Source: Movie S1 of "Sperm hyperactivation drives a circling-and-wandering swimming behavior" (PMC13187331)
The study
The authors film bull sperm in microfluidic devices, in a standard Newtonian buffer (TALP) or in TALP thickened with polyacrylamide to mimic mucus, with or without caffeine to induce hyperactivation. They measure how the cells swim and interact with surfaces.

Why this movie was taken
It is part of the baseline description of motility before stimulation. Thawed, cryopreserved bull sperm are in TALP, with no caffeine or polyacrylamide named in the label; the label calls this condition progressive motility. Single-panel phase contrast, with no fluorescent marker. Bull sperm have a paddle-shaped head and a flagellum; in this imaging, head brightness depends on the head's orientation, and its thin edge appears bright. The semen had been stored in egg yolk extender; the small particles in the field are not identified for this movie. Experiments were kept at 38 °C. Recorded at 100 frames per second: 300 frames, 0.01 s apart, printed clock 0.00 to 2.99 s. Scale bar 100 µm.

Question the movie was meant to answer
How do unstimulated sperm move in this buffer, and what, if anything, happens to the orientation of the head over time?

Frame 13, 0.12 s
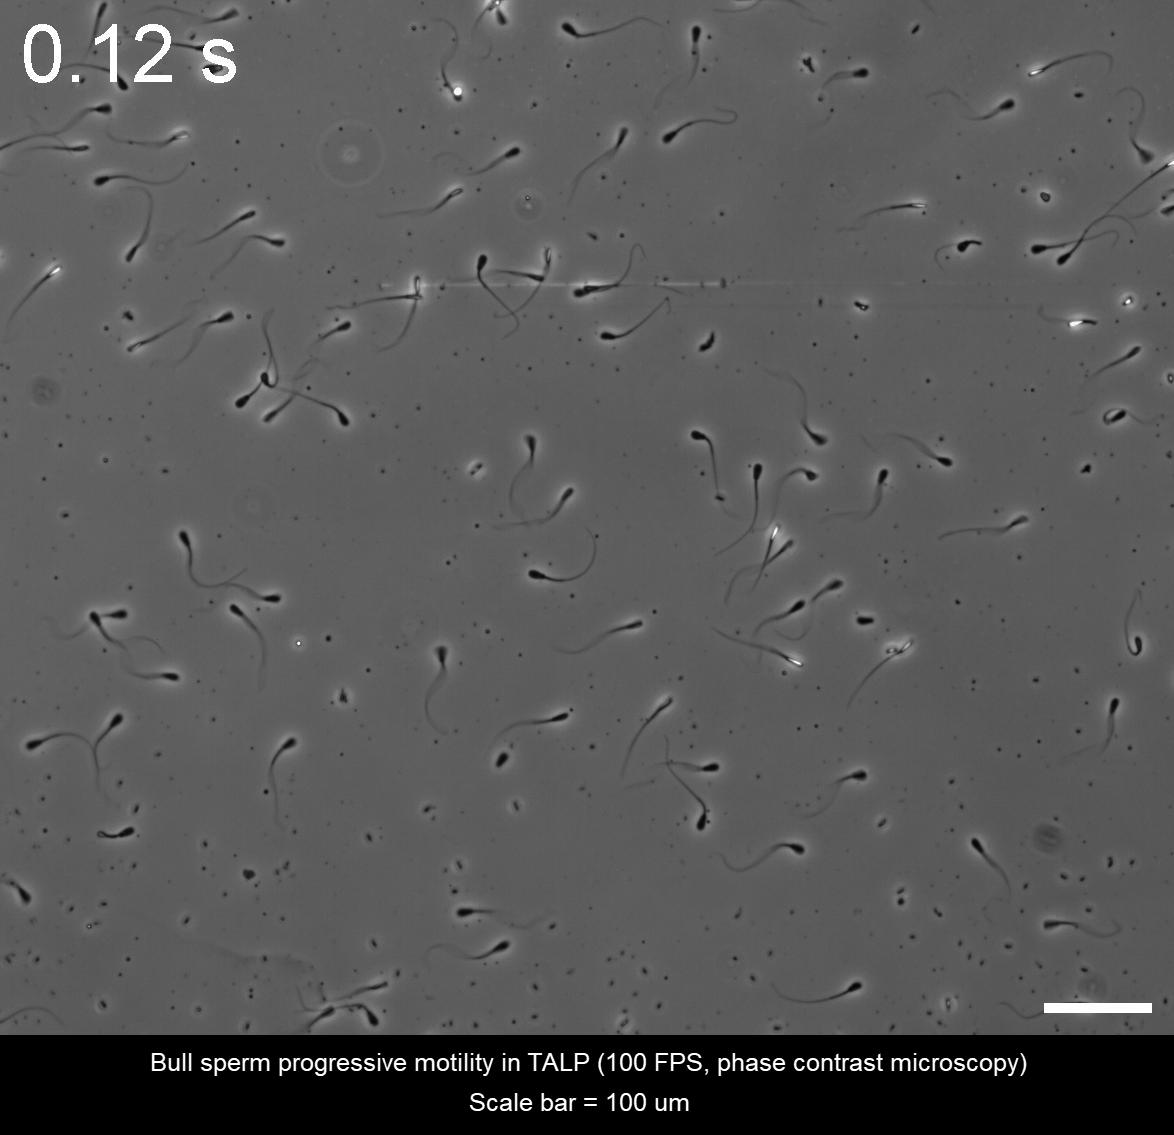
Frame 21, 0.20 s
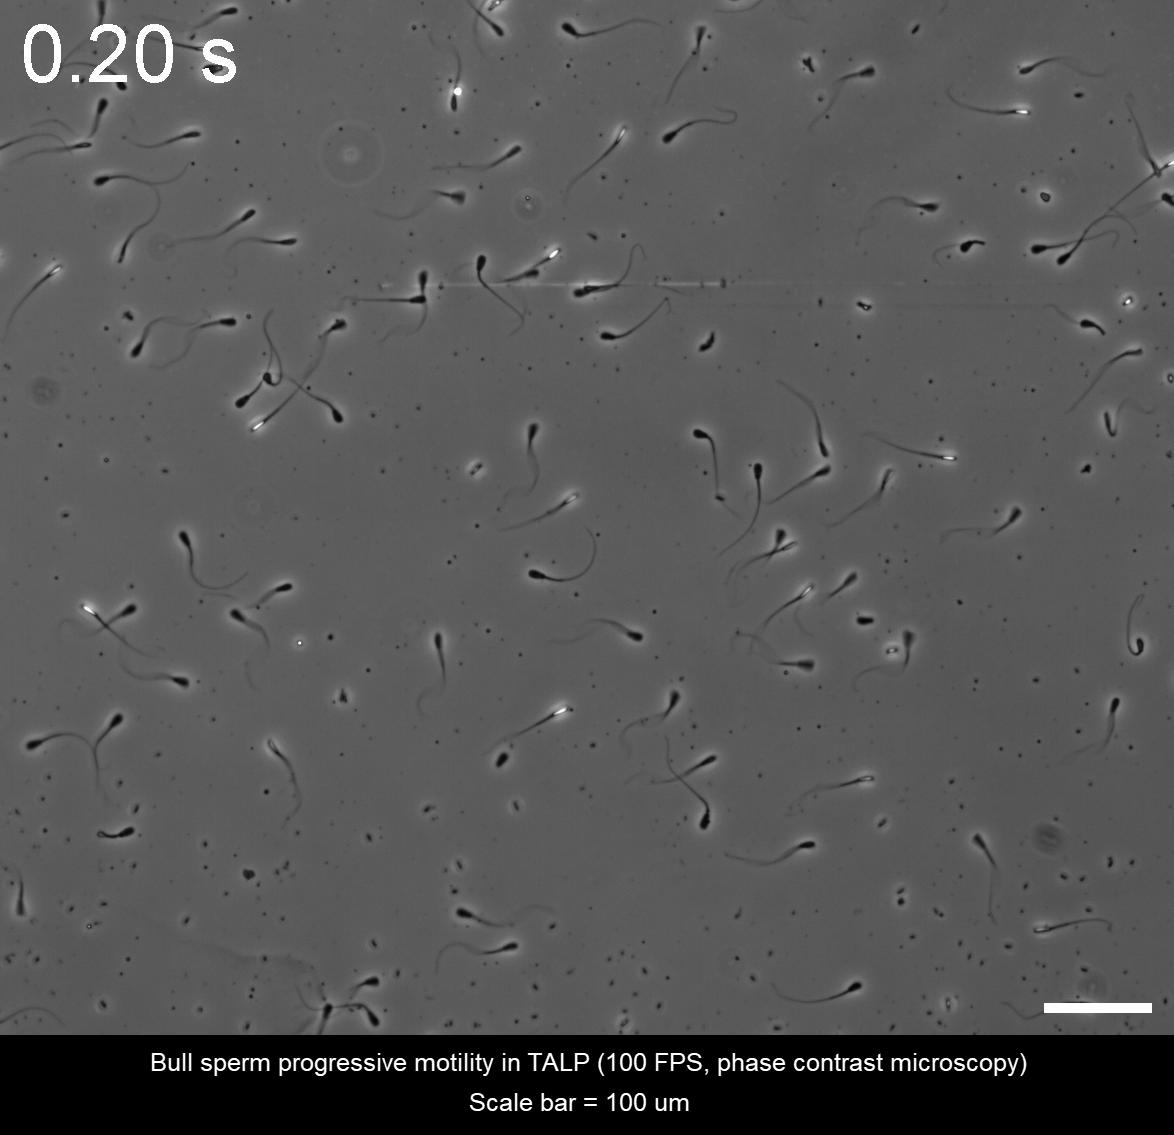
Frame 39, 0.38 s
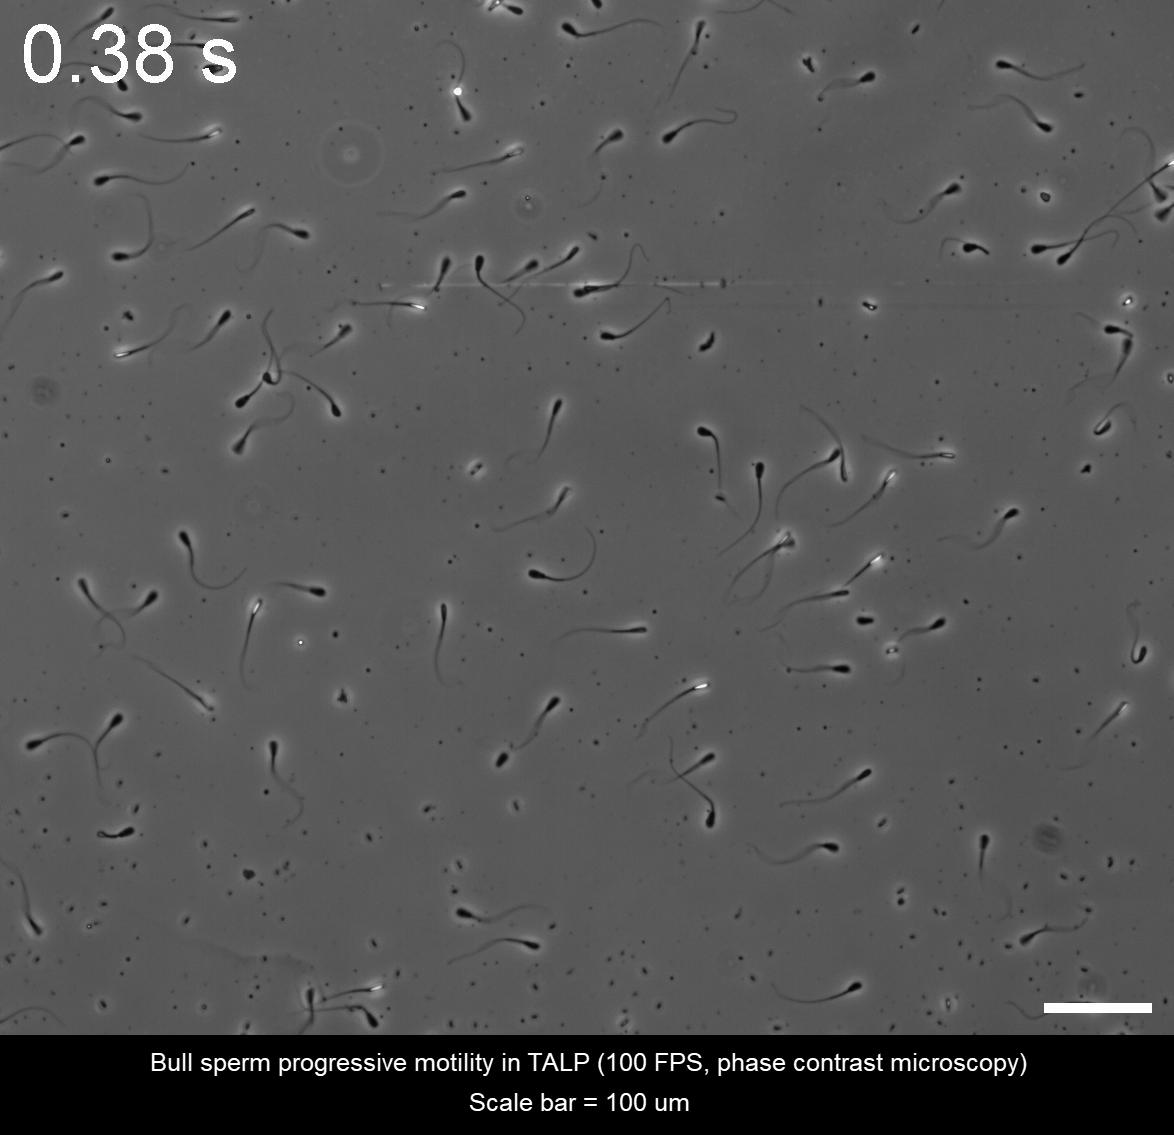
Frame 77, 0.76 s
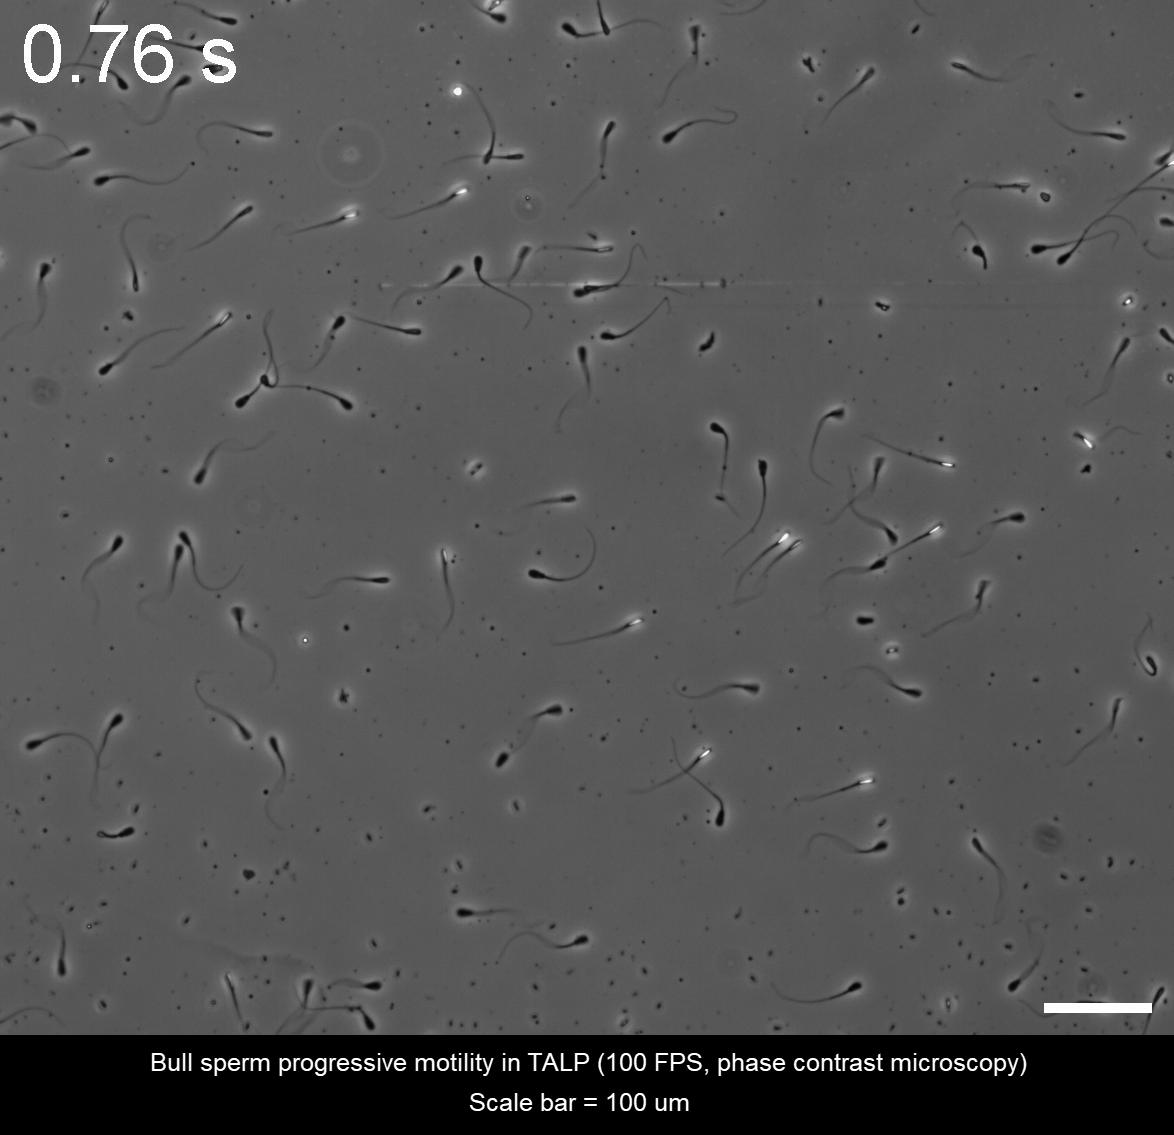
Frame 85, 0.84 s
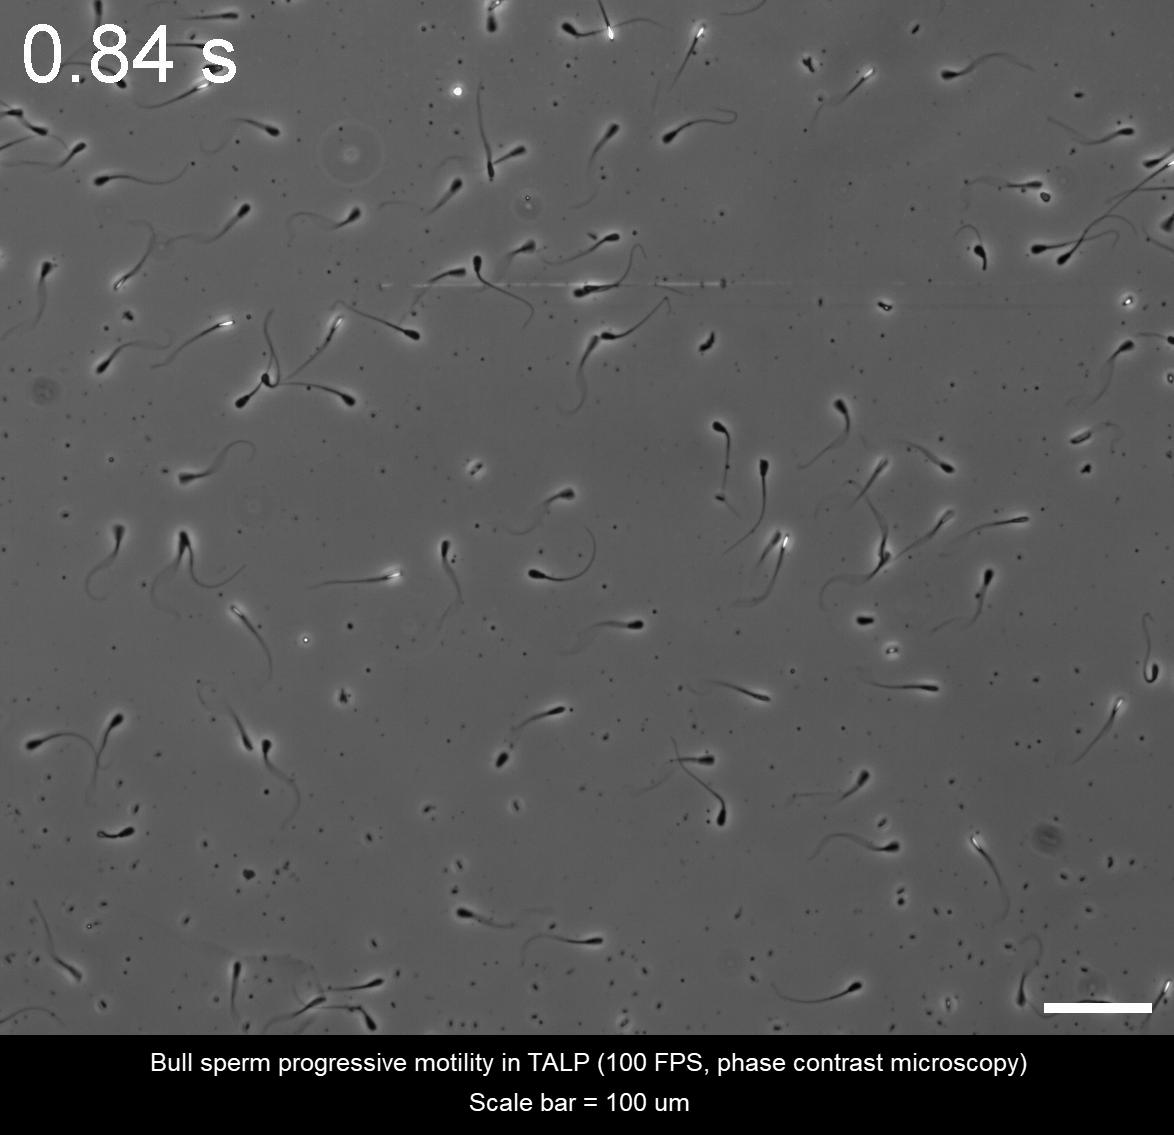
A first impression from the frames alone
A beating, advancing sperm shows no clear edge view for almost 3 s and follows one left-hand arc. The head is dark and broad in all clear sampled views while its tail beats and its head swings, and its path keeps turning left. Flashing cells pass beside it in the same fluid. It is therefore a natural non-rolling cell within an unstimulated population, the baseline the authors may contrast with other conditions. Established work links non-rolling bull sperm to circling. Inference: the beat is nearly planar, or the flat head is held parallel to a nearby wall. The arc's constant sense suggests that the same face stays toward the viewer.

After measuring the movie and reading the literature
One sperm in the field never rolls over
Among dozens of bull sperm that spin as they swim, one keeps the flat of its head in view and curves left for three seconds, which matches the rare non-spinning circlers (under 5%) already described in this same buffer.

Most bull sperm in this movie spin about their long axis as they swim, and each time the flat head turns edge-on it flashes white. In 36 long advancing tracks the median flash frequency is 16 Hz, about 8 rolls per second at two edge views per roll, close to the paper's 9.0 +/- 2.0 Hz.

The cell picked out by the first reader does not flash: 0 of 215 clean frames. Measured in the same way, 35 of 35 tracks of other advancing sperm flash, and none goes 59 frames without doing so, while this cell has clean runs of 59 and 103. Its tail is active: the head swings at about 22 Hz and the cell travels at 128 um/s. It follows a left-hand arc of about 136 um radius, turning about 150 degrees.

Several results limit the claim. The turn is one-sided but nearly stops over frames 101-140, after the cell passes an inert sperm. Some rolling tracks turn as fast, so the arc alone does not mark this cell. It overlaps the inert sperm at about 76-99 and a roller at about 222-247. Where the two heads separate in the second overlap, the flashes belong to the roller; a single hidden flip remains possible, sustained rolling does not. A census of 103 advancing fragments found no second such cell, so everything here is n = 1.

The likeliest cause is that, without rolling, the asymmetry of its beat is not averaged out and bends the path. That cause is inferred. Planarity of the beat, wall distance and which face is toward the viewer cannot be read from one focal plane. Full slither swimming at the glass is less likely because reported slither cells are about half as fast.

The source paper describes plain-buffer sperm as straight, rolling swimmers and plots no non-rolling class there; it reports non-rolling circling in the mucus-like fluid. An earlier bull sperm study, however, states that in standard TALP fewer than 5% of sperm beat in plane with asymmetry and circle without rolling, and that stronger asymmetry makes rolling easier to lose. This cell's circle, about 270 um across, is tighter than most forced circlers in PAM without caffeine, as that predicts. The observation is sound and the finding is ordinary. No other movie opened repeats the condition.

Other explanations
1. Slither swimming within 1 um of the glass: about 10% as the full mode, though wall proximity may well help keep the head flat (the paper says TALP sperm swim near top and bottom surfaces). For: slither bull sperm keep the head flat and over 74% turn counterclockwise seen from below. Against: they swim at about 59 um/s with small head displacement; this cell swims at 128 um/s. Viewing side unknown here.
2. A rolling cell whose flashes fall between 10 ms frames: under 1%. 0 of 35 control tracks has a 59-frame flash-free window.
3. A single flip hidden in an overlap: about 5%; identity swap at 222-247: about 3%. One dark and one flashing head go in, the same pair comes out, and turning keeps its sense.
4. Rolling blocked by contact: about 3%. The head is flat before, between and after the contacts. Contact may still explain the pause in turning.
5. Head or tail damage from freezing as the root cause: cannot be tested here.

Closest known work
PMC8387022 (eLife 2021, opened), nearest: bull sperm in standard TALP, under 5% beat in plane, do not roll and circle, while the rest roll and progress. Same species, buffer, phase-contrast cue and link to path. Left as new: only another example cell, with its numbers.
PMC4667638 (slither swimming, opened): bull sperm within 1 um of a surface, flat head, no rotation, over 74% counterclockwise; about half this cell's speed.
PMC4354980 (mouse, opened): non-rolling sperm circle according to beat asymmetry, with face orientation linked to circling sense. Different species.
PMC13187331 (source paper, opened): same link in PAM, not in plain TALP.

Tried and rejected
- Straight-swimming non-rollers: three fast straight tracks (228, 248, 48) showed no flash in a first pass, but tiles showed regular flashes just outside the spot measured, because the tracker sat on the neck. Rejected.
- Long flash-free gaps in tracks 237 and 89: neck lock, and a stationary particle. Rejected.
- Wider-radius census of shorter fragments: no second advancing non-roller.
- Chance misses of the flash: rejected by the matched control. The seven excluded long tracks were two pieces covering the target, the four neck-locked ones and the particle.
- Repeated or spliced frames: none, frame differences 1.9-2.5. Drift: 0 px over the whole field.
- A constant turn: rejected, it nearly stops over frames 101-140.
- Turn rate as a unique mark of this cell: rejected, some rolling tracks turn as fast.

